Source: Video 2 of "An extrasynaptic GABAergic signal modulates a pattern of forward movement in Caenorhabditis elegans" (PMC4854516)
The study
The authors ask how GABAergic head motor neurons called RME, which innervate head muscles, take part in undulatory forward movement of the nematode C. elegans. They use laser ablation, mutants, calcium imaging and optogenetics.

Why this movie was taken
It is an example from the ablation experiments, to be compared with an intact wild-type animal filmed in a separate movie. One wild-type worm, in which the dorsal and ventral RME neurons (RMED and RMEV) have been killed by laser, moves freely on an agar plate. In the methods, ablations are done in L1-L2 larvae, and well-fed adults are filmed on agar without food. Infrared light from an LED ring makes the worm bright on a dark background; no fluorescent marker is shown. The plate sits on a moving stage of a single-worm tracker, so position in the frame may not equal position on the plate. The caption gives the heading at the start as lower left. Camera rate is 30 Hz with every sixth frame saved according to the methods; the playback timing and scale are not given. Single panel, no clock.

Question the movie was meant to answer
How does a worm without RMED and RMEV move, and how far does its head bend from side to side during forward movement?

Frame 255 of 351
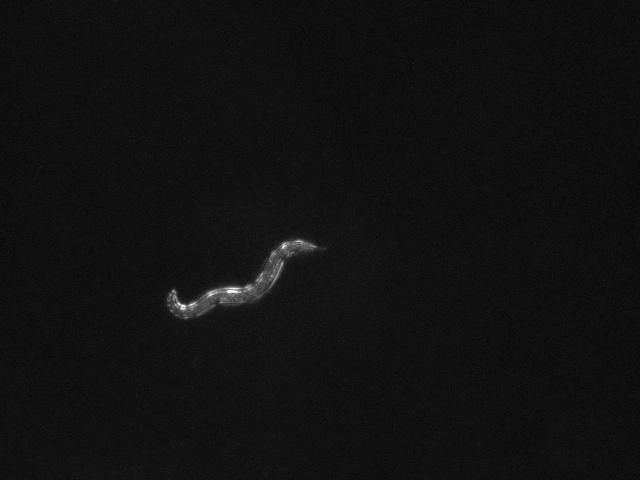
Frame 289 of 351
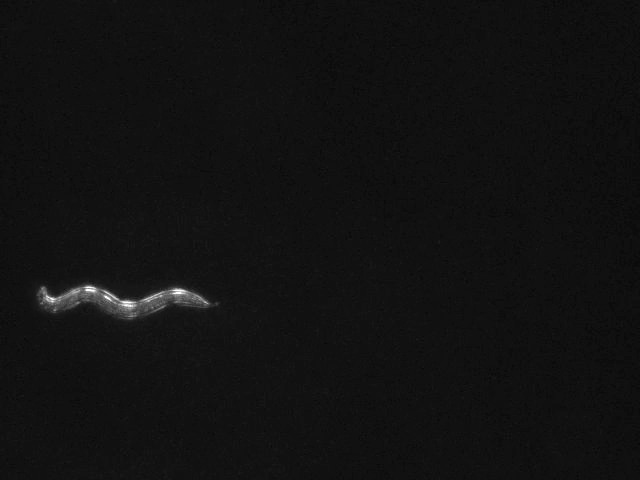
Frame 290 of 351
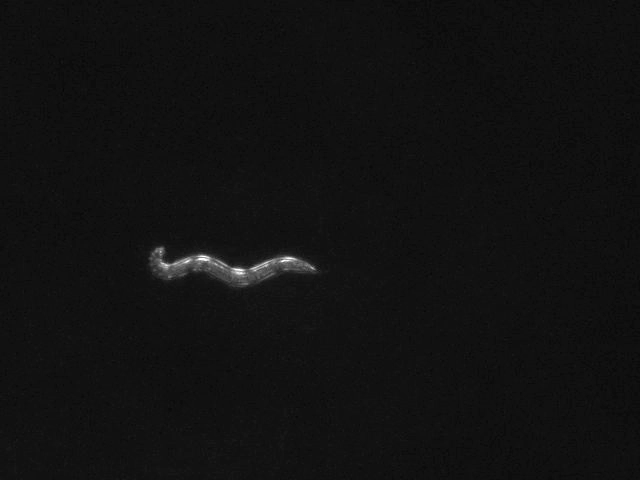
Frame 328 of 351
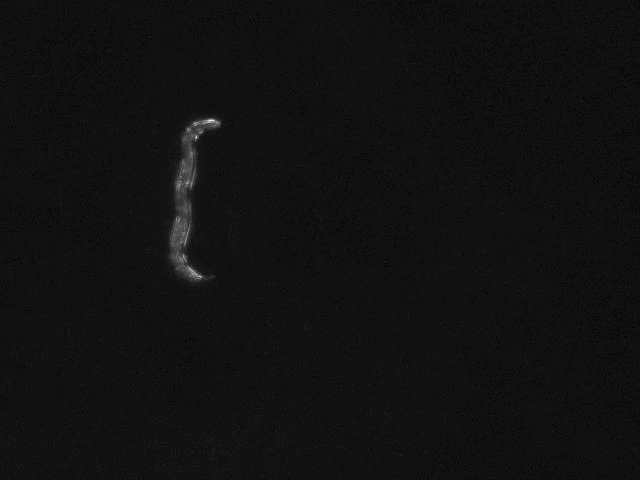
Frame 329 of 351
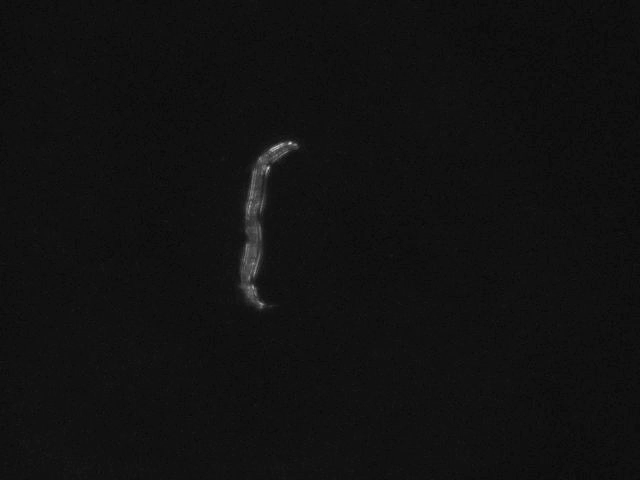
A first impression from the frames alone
Body bends flatten together as the head folds, instead of travelling out of the tail. At frames 290-291 the body carries a fairly even wave, with about three clear bends behind the head. By frame 301 the head and neck have folded sharply and everything behind the fold is straight. The stage looks still between 291 and 301, and the tail advances only about a quarter of a body length, so at least the two more anterior bends should still lie in the body if they stayed fixed on the agar as in most of the movie. They have vanished in place. Inference: the alternating dorsal-ventral drive along the cord was reduced or became uniform during the fold, as if a whole-body turning command overrode the wave, or the deep fold mechanically pulled the rear straight. Earlier notes call this 'flattening tailward', but here the loss looks near-simultaneous rather than progressive.

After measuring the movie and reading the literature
Worm's rear straightens as its head folds
Once in this movie, as the worm folded its head sharply back, two bends already in its body flattened where they lay within a few frames, in a quick front-to-back order, instead of travelling out of the tail.

This report rests on one strong event in one animal. The tests of cause (calcium, force, the same fold in an intact worm) cannot be run here, so the cause is untested.

A crawling worm normally makes a bend at its head and passes it backwards, so the bend stays fixed on the agar while the body slides through it. The first reader noticed an exception: at frames 290-301 the head folds sharply and the bends behind it vanish without leaving by the tail.

That is correct for two bends. The full frame series shows the anterior crest flattening first, then the middle trough, then the bend near the tail. The stage is still from 290 onward and the tail advances only 0.22 body length. Rear curvature falls to its lowest value in the movie, and the body shifts sideways by 11-12 px. The loss is not strictly simultaneous: half-loss comes at about frame 295.5, 297 and 298, in that order under every smoothing tried, several times faster than ordinary bend travel in this worm. The rearmost bend was close to leaving anyway.

The worm had almost stopped in frames 289-293 while holding a tight head hook, and the crest was already weakening. As the hook opened, the tail moved forward at 8-9 px/frame and slack disappeared. The trough, bent to the same side as the fold, also flattened, which argues against one-sided contraction. I infer fading tone followed by the rear being drawn straight. Against this, the crest lost about 40% of its curvature before the fastest slide, and similar tail steps occur elsewhere without flattening. A nervous command that cancels the wave remains possible.

It is not a fixed consequence of deep bending: the deep bend at frames 161-176 left earlier bends intact, so the count is 1 of 2. The strong form appeared in 0 of 4 other movies. The unc-25 and SMD-ablated worms show weaker amplitude loss, but there the pattern still shifts tailward. The wild-type movie has no deep fold, so a role for RMED/V cannot be judged.

The paper does not report this in the passages read; its methods exclude turning frames, and the ablation figure, 1C, shows head amplitude only (also 20, 39). The nearest work describes a travelling head pulse added to a continuing body wave; others describe fold-side hypercontraction and propulsion from the deep bend. What is left as new is rapid loss of existing bends in a single turn, a modest variation on known behaviour.

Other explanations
1. Turning command that reduces alternating drive in the cord (about 27%). For: flattening outruns the normal wave and begins during the pause. Against: ordered front to back over 2-3 frames; 1 of 2 deep bends only; no neural or muscle recording.
2. Uniform one-sided contraction along the cord (about 5%). Against: the bend on the same side as the fold also vanishes.
3. Ordinary propagation off the tail (about 5% for the anterior two bends). Fits the rearmost bend. Against: over frames 294-297 the curvature pattern no longer matches a shifted copy of itself (correlation 0.4-0.6, amplitude kept 0.37-0.53 over three frames), whereas all but one of the weakest-amplitude steps listed for the other four movies correlate at 0.85 or more.
4. Artefact: hidden stage move, gap or tracing error (about 3%). Against; visible by eye.
5. Poor bend maintenance peculiar to this slow worm, without any special link to the fold (about 10%). For: amplitude loss to 0.49-0.59 over three frames also occurs near frames 21-23, 40-41 and 206 with the pattern still shifting; 10 of 35 bands here end before 0.82 L, against 0/9, 0/7, 0/15 and 2/42 elsewhere. Several of the 10 are stage-jump, frame-edge, reversal or merging errors, so that count is weak.

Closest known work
Nearest: PMC5030097 (opened by keyword). Deep turns are the body wave plus a head-curvature pulse that travels head to tail, with the body wave still progressing during the turn. Same: a deep bend starting at the head and travelling tailward. Left as new: in one event the bends ahead of the pulse are lost quickly in place; this was not found in the passages read.
PMC3614513 (opened by keyword): omega turns need ventral hypercontraction and dorsal relaxation as the sharp bend propagates. Differs: here the rear goes straight and loses bends of both signs.
PMC3391229 (opened by keyword): abrupt wave changes are set at the head and propagate without slip; occasional slip is treated as trail imperfection. Differs: already formed bends are lost with sideways slip.
PMC11057871 (opened by keyword): mechanical model in which the deep bend gives significant propulsion during turns. Compatible with, but no test of, the fold drawing the rear forward.
PMC6736843 (abstract only): RIS activation stops locomotion while posture and muscle tone are kept, which contrasts with the fading here.

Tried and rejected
Ordinary tailward exit (holds only for the rearmost bend). Hidden stage move or gap (background shift zero). Exact simultaneity (half-loss times differ by 2-3 frames in a consistent order). Uniform one-sided contraction (same-side bend also flattens). 'Every deep bend erases the wave': rejected by frames 161-176. Forward surge as a sufficient cause: similar tail steps occur without flattening. Repeat of the strong form in Videos 3 and 7: not upheld, since the pattern there keeps shifting tailward while it weakens and 0 of 7 unc-25 bands end early. Band-survival counting was too contaminated by stage jumps and merging to rest on.

